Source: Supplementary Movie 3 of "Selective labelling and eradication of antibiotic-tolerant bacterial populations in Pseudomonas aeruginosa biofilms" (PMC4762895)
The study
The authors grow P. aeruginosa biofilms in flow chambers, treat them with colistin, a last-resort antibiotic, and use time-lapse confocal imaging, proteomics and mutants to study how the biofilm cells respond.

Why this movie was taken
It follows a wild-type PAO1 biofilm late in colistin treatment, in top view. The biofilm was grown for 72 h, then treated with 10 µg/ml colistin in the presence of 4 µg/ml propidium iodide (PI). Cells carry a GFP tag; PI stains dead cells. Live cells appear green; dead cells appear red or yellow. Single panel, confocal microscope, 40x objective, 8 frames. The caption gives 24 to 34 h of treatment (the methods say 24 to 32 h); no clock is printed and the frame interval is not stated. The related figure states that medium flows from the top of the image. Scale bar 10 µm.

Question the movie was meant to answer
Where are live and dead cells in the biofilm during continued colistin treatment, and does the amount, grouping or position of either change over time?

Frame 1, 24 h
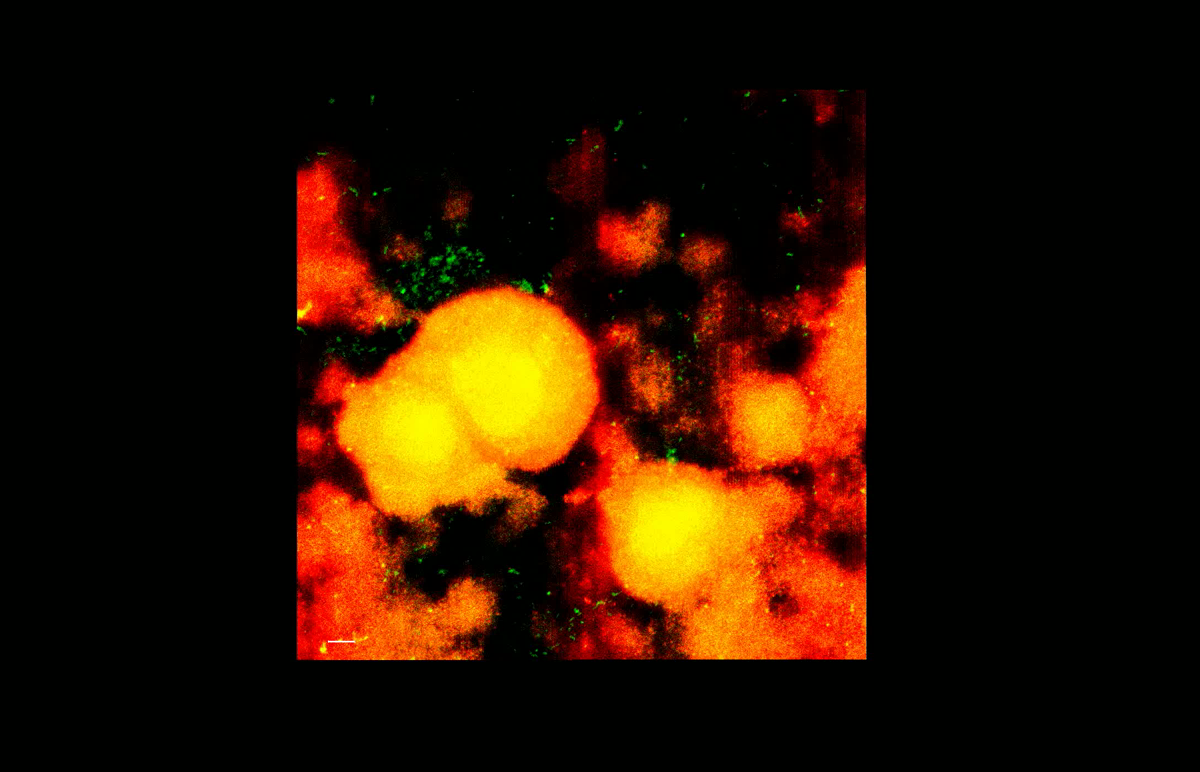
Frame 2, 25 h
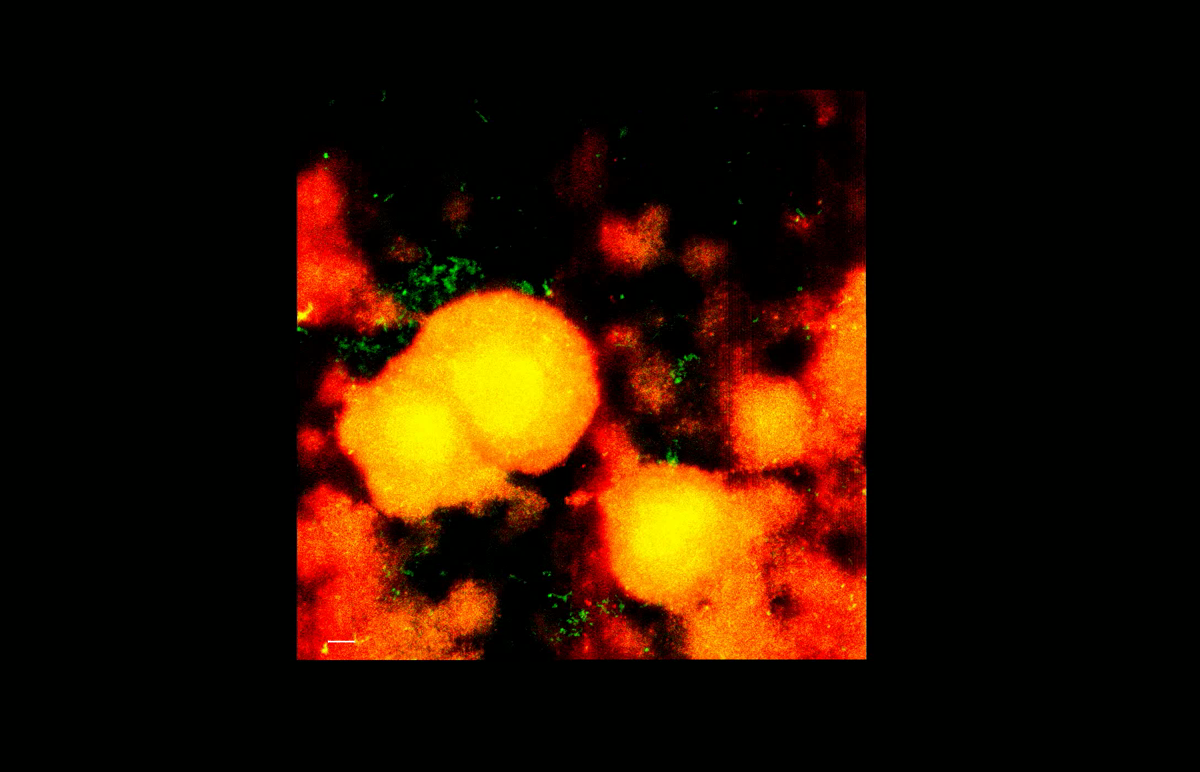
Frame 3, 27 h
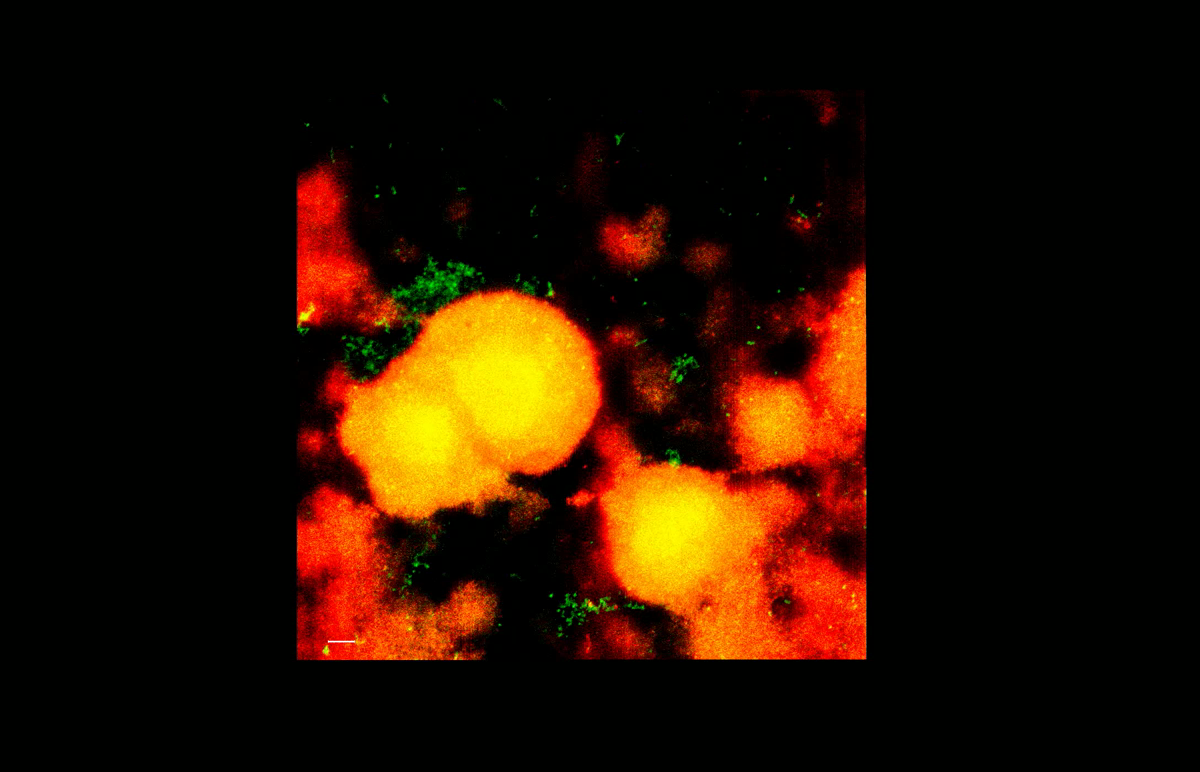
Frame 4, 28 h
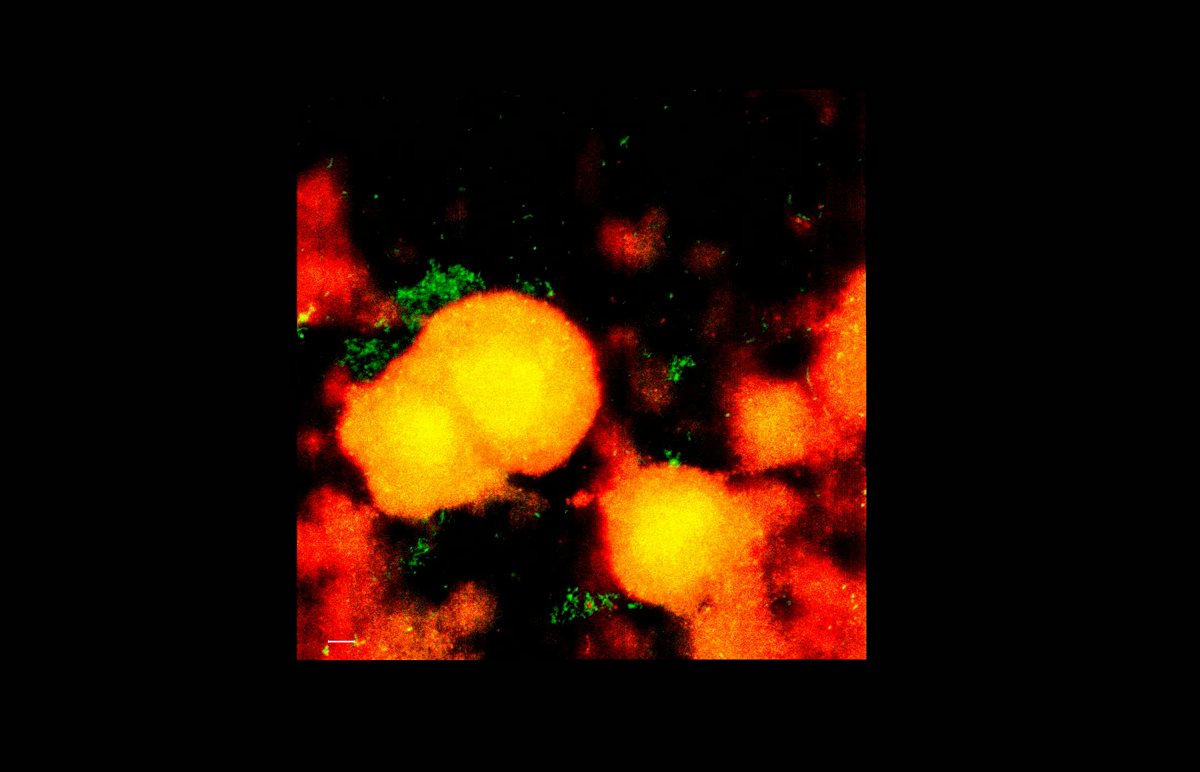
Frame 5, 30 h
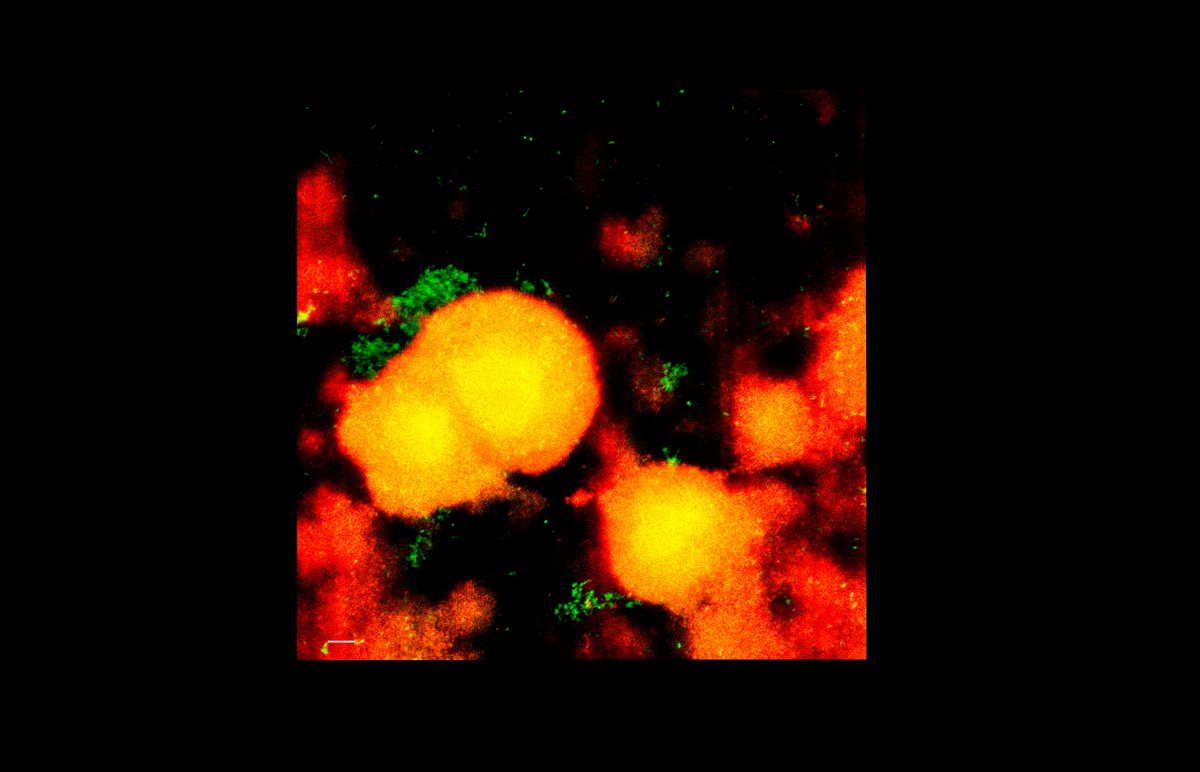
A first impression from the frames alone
Colistin survivors change from dispersed cells into compact aggregates beside dead biomass. Seen: at 24 h the PI-excluding cells are loose scatter. By 27 h they occupy discrete groups, and by 34 h these are dense. By my notes, the aggregates' live area rises about fourfold (roughly 230 to 990 µm²), while the large dead microcolonies stay fixed. Established: P. aeruginosa can twitch with type IV pili, and colistin permeabilises membranes and so admits PI. Inference: tolerant cells actively assemble under the drug instead of waiting in place, and may be founding a second biofilm beside the dead one. The early threefold gain at the central site within about an hour favours recruitment there. The source of the later gains is open.

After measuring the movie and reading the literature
Colistin survivors gather into clumps beside dead biofilm
Between about 24 and 34 hours of colistin in one biofilm field, living bacteria at five of five sites went from loose scatter to denser clumps beside dead biofilm, two of which clearly shifted position, as the source paper already reports.

What cannot be tested here comes first. Frames are over an hour apart, one biofilm was filmed, and there is no mutant movie, so single-cell paths, clonality and the role of pili are outside this movie.

The observation itself holds. At five of five sites, chosen after the fact in one field, live cells became denser and covered more area. Local occupancy rose from at most 0.18 to 0.56-0.80 per site. Total area rose from 86 to 855 µm²; the first reader's fourfold is not stable, since thresholds give 7- to 17-fold. The largest dead microcolony keeps its area, and drift is under 1 µm. The side view shows the same change in depth, but it is the same biofilm, so there is no independent repeat.

How the clumps form is less uniform than the first reader suggests. Clear displacement is seen at two of five: the downstream group travels about 19 µm mainly upstream, the gap group about 9 µm mainly downstream, and both leave about 80% or more of their frame-3 ground. Channel and flank vacate 31% and 25%, the crevice 6%. Spread falls clearly at three sites and rises at the flank, where a loose cloud already lay at 24 h. The flank and crevice thus look more like filling than gathering. Four of five sites end closer to the three largest dead masses; the gap group does not.

Growth is probably involved. Scatter lost outside the sites in the first interval (41 µm²) covers only part of the gain inside (115 µm²), and no steady outside loss feeds the later gains. The first gap gain is too fast for division alone by inference; later doublings are mostly 3-10 h. Brightening within the sites (89 to 131) and unmasking at gap and channel add to apparent area, and the flank's fold change is sensitive to display gain.

The source paper already makes the main point from this movie: aggregates tracked towards dead microcolonies, unrelated to flow, forming a new tolerant biofilm. Its model has cells expanding and migrating. Mutants, a quorum-sensing reporter, erythromycin and an iron chelator follow, as endpoint images. Supplementary Fig. 3 shows compact survivor colonies already at 24 h in another strain, so this timing is not general. A later paper shows pilus-driven movement towards antibiotics, without this gathering in the passages I read.

What remains is one group in five that departs from the paper's rule about large microcolonies. The finding is real and already published.

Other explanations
1) Growth in place only (about 0.15 overall; likely the main process at crevice and possibly flank). For: slow later gains, rising c.f.u., crevice hardly vacated, flank spread not shrinking. Against: downstream and gap groups leave 86% and 79% of their frame-3 ground. Death or loss of outer cells with regrowth elsewhere could mimic this and is not excluded.
2) Focus, depth or gain (about 0.03 as main cause). The side view of the same stack shows loose clouds becoming solid. Dead-core green falls 243 to 226 and scattered live cells stay at median 90-100. Against me: median green inside the sites rises 89 to 131, so brightening or overlap adds to area; and at 2x gain frame-1 flank area reads 605 µm² (haze included), above its final 387. The flank fold change is therefore weak; gap and channel survive the test (25 v 89, 32 v 164).
3) Unmasking by fading dead signal (about 0.1 as contributor). 82% of the gap's and 63% of the channel's new pixels were red in frame 1, against 8-22% at the other three.
4) Passive collection by flow or matrix contraction (about 0.1). Opposite displacements argue against simple flow; eddies are not excluded.
5) Survivors clearing small dead lumps: lumps without live contact fade as much (125 to 14, 77 to 4), so rejected.

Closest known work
Nearest is the source, PMC4762895 (opened): same movie, same claim of migration and new tolerant biofilm. Left as new: only my area, density and vacated-ground numbers, and the gap group as an exception.
PMC9734745 (opened, passages): P. aeruginosa twitches towards antibiotics in gradients, movement biased across the flow, cells remain motile far above the inhibitory dose. Same organism and pilus motility; differs in ciprofloxacin gradients, developing biofilm, and no gathering beside dead microcolonies in the passages read.
PMC13390480 (opened by keyword, no match; abstract): siderophores protect PAO1 biofilms from colistin; no migration in the abstract.
PMC7438516 and PMC11726461 (not opened; abstracts): dead or lysed cells signal to survivors; other systems.
The source cites refs 18 and 37 for pili-linked colistin tolerance and iron-seeking movement; not read.

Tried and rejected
Random placement of whole connected pieces gave the same dense fraction as observed (0.78 v 0.78 in frame 8; similar in most frames) because late pieces are already clumps; it neither supports nor refutes assembly. Contraction as a general rule failed: spread fell clearly at 3 of 5 sites and rose at the flank. Whole-field approach to dead mass also occurs outside the sites (17.1 to 10.1 µm), possibly edge bleed, so it is not used as proof of attraction. Clearing of dead lumps by live cells rejected. The first threshold run stopped with an error at G>90 after giving areas.

